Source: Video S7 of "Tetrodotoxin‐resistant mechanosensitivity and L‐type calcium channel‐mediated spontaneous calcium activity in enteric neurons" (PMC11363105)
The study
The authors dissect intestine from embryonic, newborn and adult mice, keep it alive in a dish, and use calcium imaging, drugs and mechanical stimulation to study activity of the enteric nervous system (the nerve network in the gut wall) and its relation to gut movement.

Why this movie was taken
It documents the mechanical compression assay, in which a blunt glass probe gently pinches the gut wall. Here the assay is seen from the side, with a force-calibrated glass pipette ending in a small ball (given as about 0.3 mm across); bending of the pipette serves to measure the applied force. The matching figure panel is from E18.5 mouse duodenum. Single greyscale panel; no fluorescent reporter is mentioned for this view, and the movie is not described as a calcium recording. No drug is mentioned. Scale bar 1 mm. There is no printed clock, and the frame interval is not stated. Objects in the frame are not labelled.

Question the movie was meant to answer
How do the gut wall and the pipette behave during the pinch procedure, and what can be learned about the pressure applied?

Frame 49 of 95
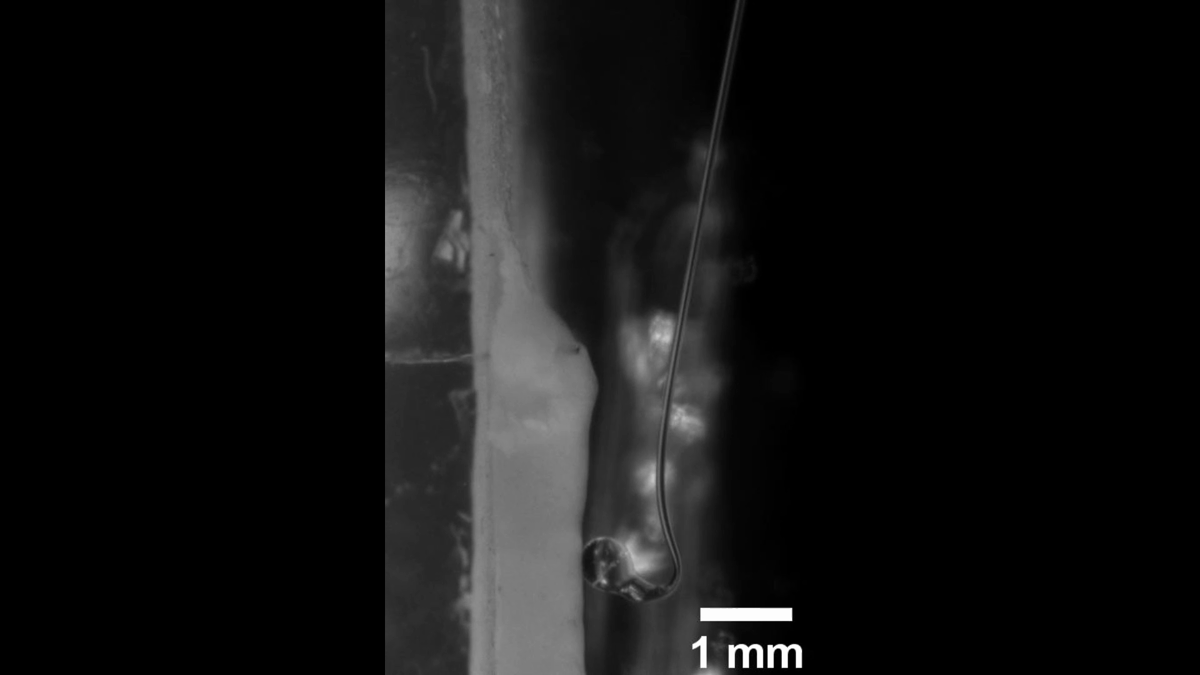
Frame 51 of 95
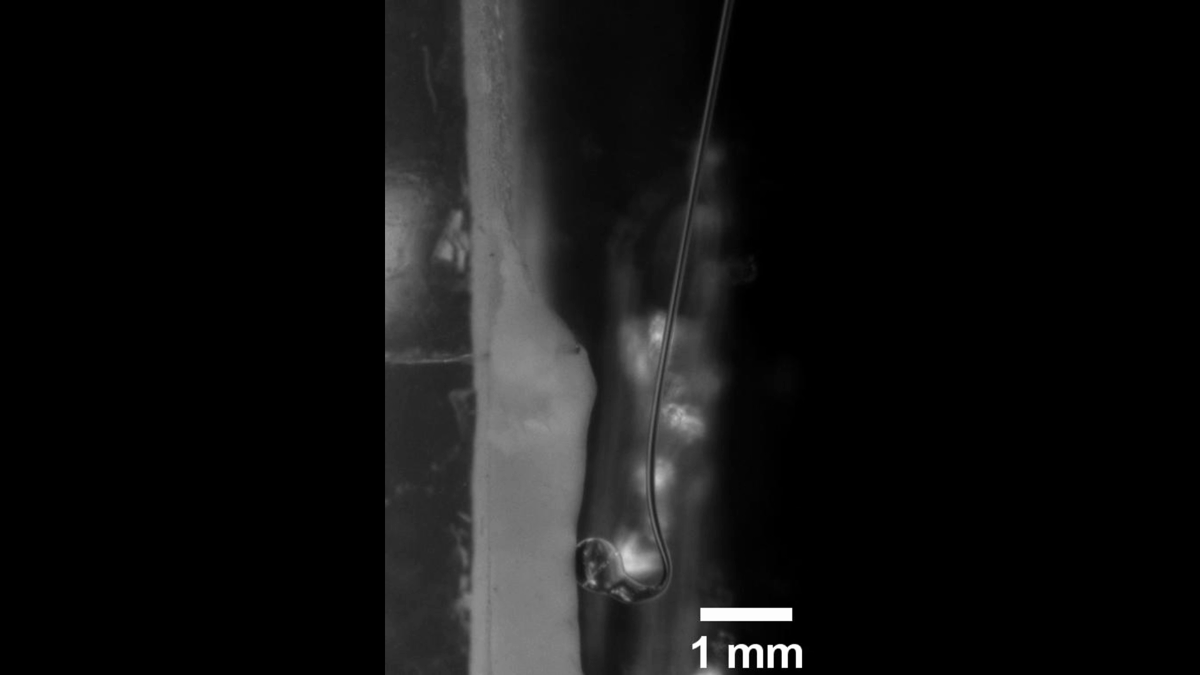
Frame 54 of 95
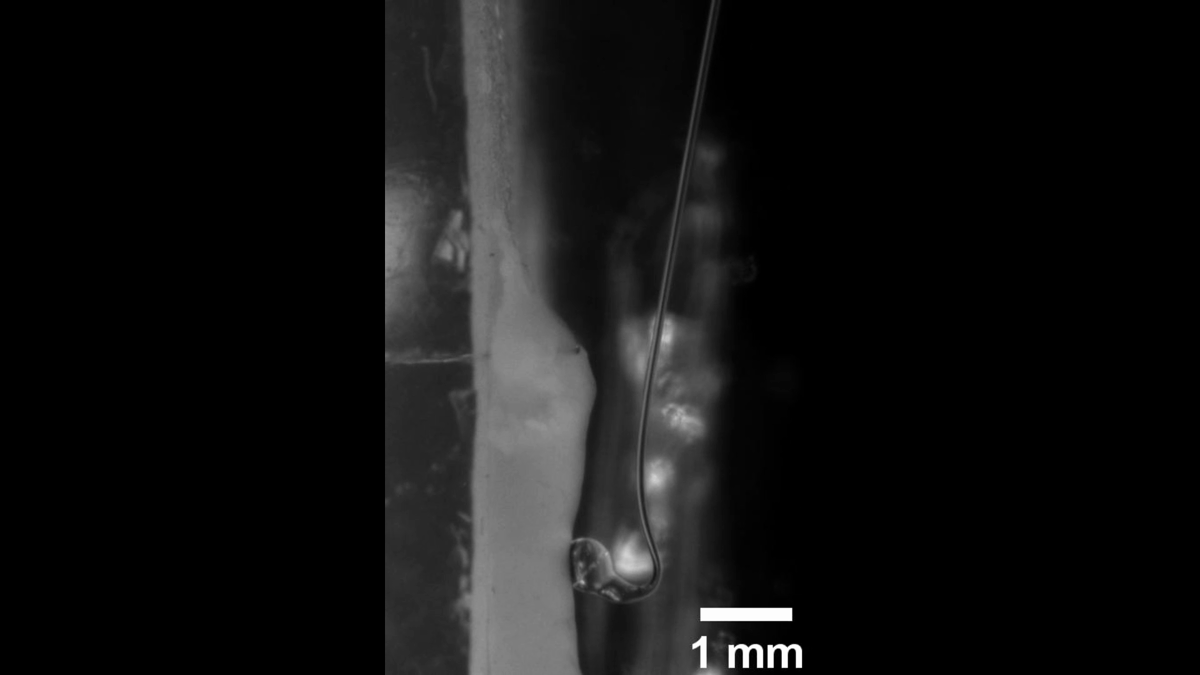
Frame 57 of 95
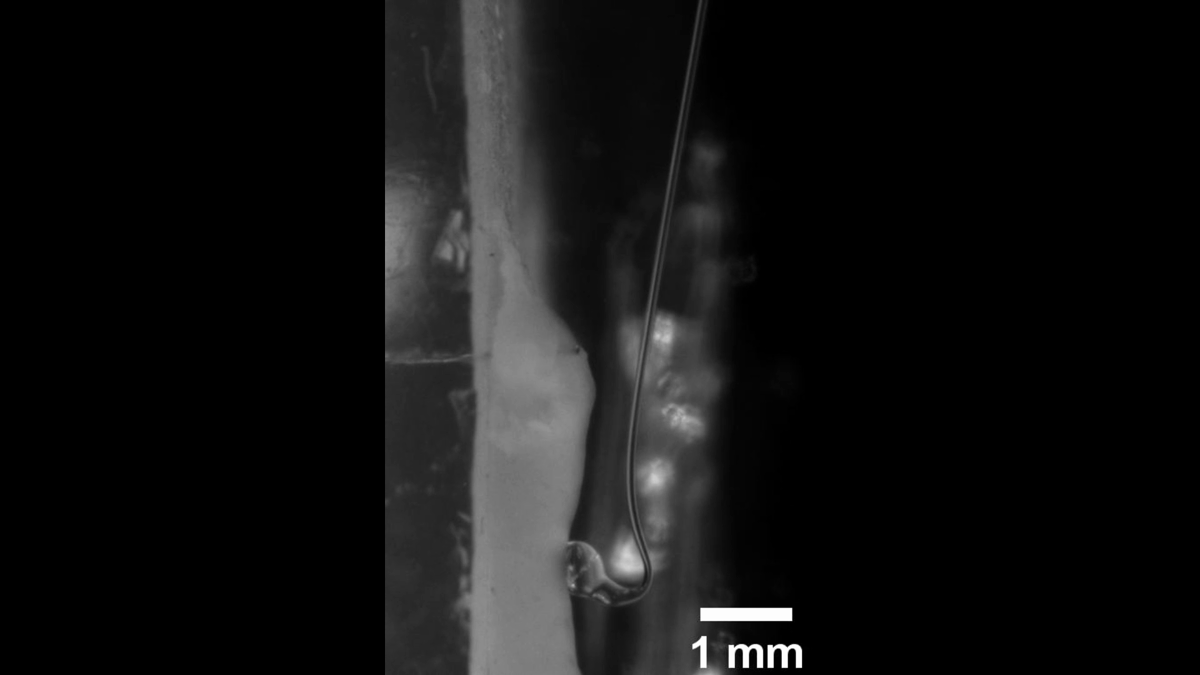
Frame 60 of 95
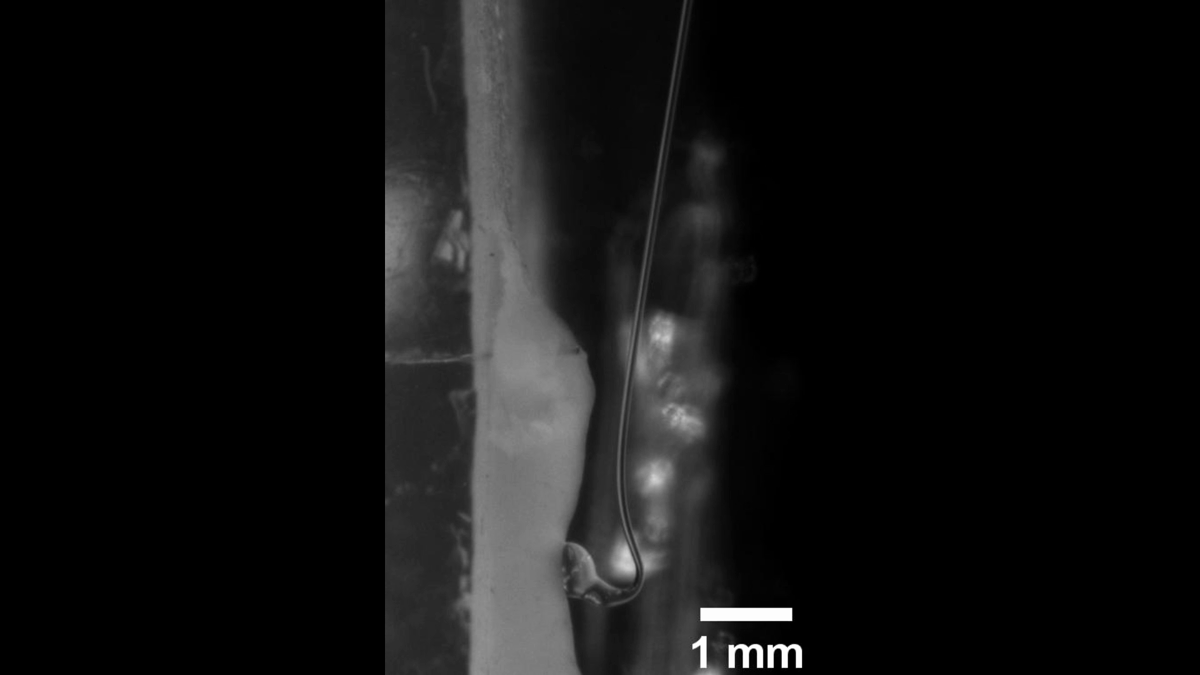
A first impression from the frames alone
The gut pushes back far less on release, and force reaches zero while the ball is still in the dent. Seen: at about 0.47 mm of ball travel past contact, the shaft's lead over the ball was about 0.17 mm on loading but 0.03-0.06 mm on unloading. By 81 the lead is about zero with the ball still roughly 0.3 mm past first contact. This is a large loop, beyond the stated measurement error. Inference: viscoelastic loss and fluid expelled from the site; relaxation of muscle under the ball is an alternative. It matters because indentation and force are not interchangeable measures of this stimulus: they differ in size at the same depth and end at different times, so depth-sensing and stress-sensing cells would receive different signals.

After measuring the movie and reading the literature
Pinched fetal gut pushes back weakly on release
In the one pinch filmed, a piece of fetal mouse gut resisted a glass ball much less on the way out than on the way in, stopped pushing while the ball was still about 0.3 mm past first contact, and was left with a shallow dent.

What cannot be decided comes first: this is one pinch of one gut, with no clock, hold, repeat, muscle block or gel control. The loop is seen; its cause is not tested.

In this side view a glass ball meets fetal mouse duodenum at about frame 49, is driven 0.6 mm further by frames 72-73, and separates between 82 and 83. Bending of the glass shaft reports the push of the tissue. At 400 um past contact the shaft leads the ball by 163 um on loading and 33 um on release; at 470 um, 234 and 90. Free-travel scatter is 2.4 um. The push reaches zero near frame 80.5, with 0.29 mm still to go to the contact position. Part of that distance is the surrounding wall having moved; measured against the flanking wall the zero lies at 0.20-0.26 mm, and the loop remains. The hook, tracked separately, confirms ball position at matched depths.

Drag and simple backlash fail: free movement in both directions, before and after contact, never tilts the shaft by more than 0.0007 rad, against 0.072 at peak. After release a local dent of about 0.08 mm remains and recovers slowly. In frames 81-82 the tilt reverses to 4% of peak, and the wall below the ball moves out and then back, as if the tissue held on to the glass.

Several results weaken the reading. In-frame curvature does not show the loop and was too biased to serve as an independent gauge, so slip of the mount under load stays possible. The shaft nearly touches the gut bulge at the peak, so the 68% area loss is approximate. The left edge that I first used to show a still gut looks like the support, and gut texture shifts by up to 0.07 mm. A viscoelastic law fitted to loading predicts the zero crossing but overestimates the push in early release.

Slow, incomplete wall recovery remains the best guess. Muscle contraction, which the paper reports in 7 of 10 pinched guts, is the main rival, because the residual narrowing extends about 1 mm. Any message for sensory cells is inference.

The paper shows one straight line to 200 um and no release branch, and calls its pressure an estimate. Such loops are expected of viscoelastic samples, and large bowel is known to dissipate energy. The finding is ordinary. Its practical use is narrow: in this pinch, the plotted loading pressure does not describe release.

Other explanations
(1) Muscle response, about 0.2 as main cause. For: the paper reports contraction in 7 of 10 pinched E18.5 guts; residual narrowing is broad, 35 um at row 668, about 1.1 mm below the ball. Against: no sharp ring; narrowing also fits slow recovery. Needs muscle block, not available.
(2) Gut rolling or sliding on its support with friction, about 0.1. For: internal texture shifts up to 0.07 mm and ends 10-30 um off. Against: the upper texture is back by frames 79-80 while the loop is still wide; the shift is far smaller than the 0.6 mm travel; row 420 returns to 0. Tracking failed in the featureless lower gut beside the ball, so motion there is unmeasured.
(3) Mount slip or holder rotation only under load, about 0.07. For: in-frame curvature is similar at equal holder position on loading and release although tilt differs. Against: baseline returns exactly; free reversal at frames 44-46 under 0.001 rad; it would not leave a dent.
(4) Shaft touching the bulge: may inflate the peak (70-73) and explain the ball going 8 um deeper as the holder backs off; not the loop at 300-470 um, where the shaft is clear. About 0.02.
(5) Fluid drag on the pipette: under 0.01.

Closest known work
Nearest: PMC7413555 (opened), modelling of indentation cycles: retraction lies below approach in viscoelastic samples, and loop area measures dissipation when adhesion and plasticity are weak. Same loop; theory, not gut.
PMC7712174 (opened): review; colorectum is viscoelastic, dissipates energy under deformation, linked to afferent adaptation. Same principle; large bowel, not indentation of fetal duodenum.
PMC4602087 (opened): enteric mechanosensitivity review; separates stress from strain. Covers the concept; no indentation loop in passages read.
PMC8206791 (opened): fetal gut strain during contraction with an elastic model; no loading-release loop in passages read.
PMC8507434 (not opened, abstract): hysteresis in mouse aorta intensified by contractile stimuli; a lead for the muscle rival.
Left as new: only the instance, one load-release cycle on one E18.5 mouse duodenum. No such curve was found in 10 title and abstract searches.

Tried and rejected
In-frame curvature as a holder-independent force gauge: position-biased, still so after background normalisation, and it does not show the loop. Left edge as proof that the gut stayed still: withdrawn, it looks like the support; texture tracking shows a shift up to 0.07 mm. Texture tracking in the lower gut failed (correlation 0.45-0.8, jumps to the search limit). Hook registration is good only near frames 54-80. Free-travel tests reject drag and simple backlash. Viscoelastic fits: right zero crossing, wrong size on early release. S8 and S9: tissue does not return to its pre-pinch position and small strains drift for tens of seconds after pinch 1 of S9, but slippage, contraction and recovery cannot be separated, so not counted.

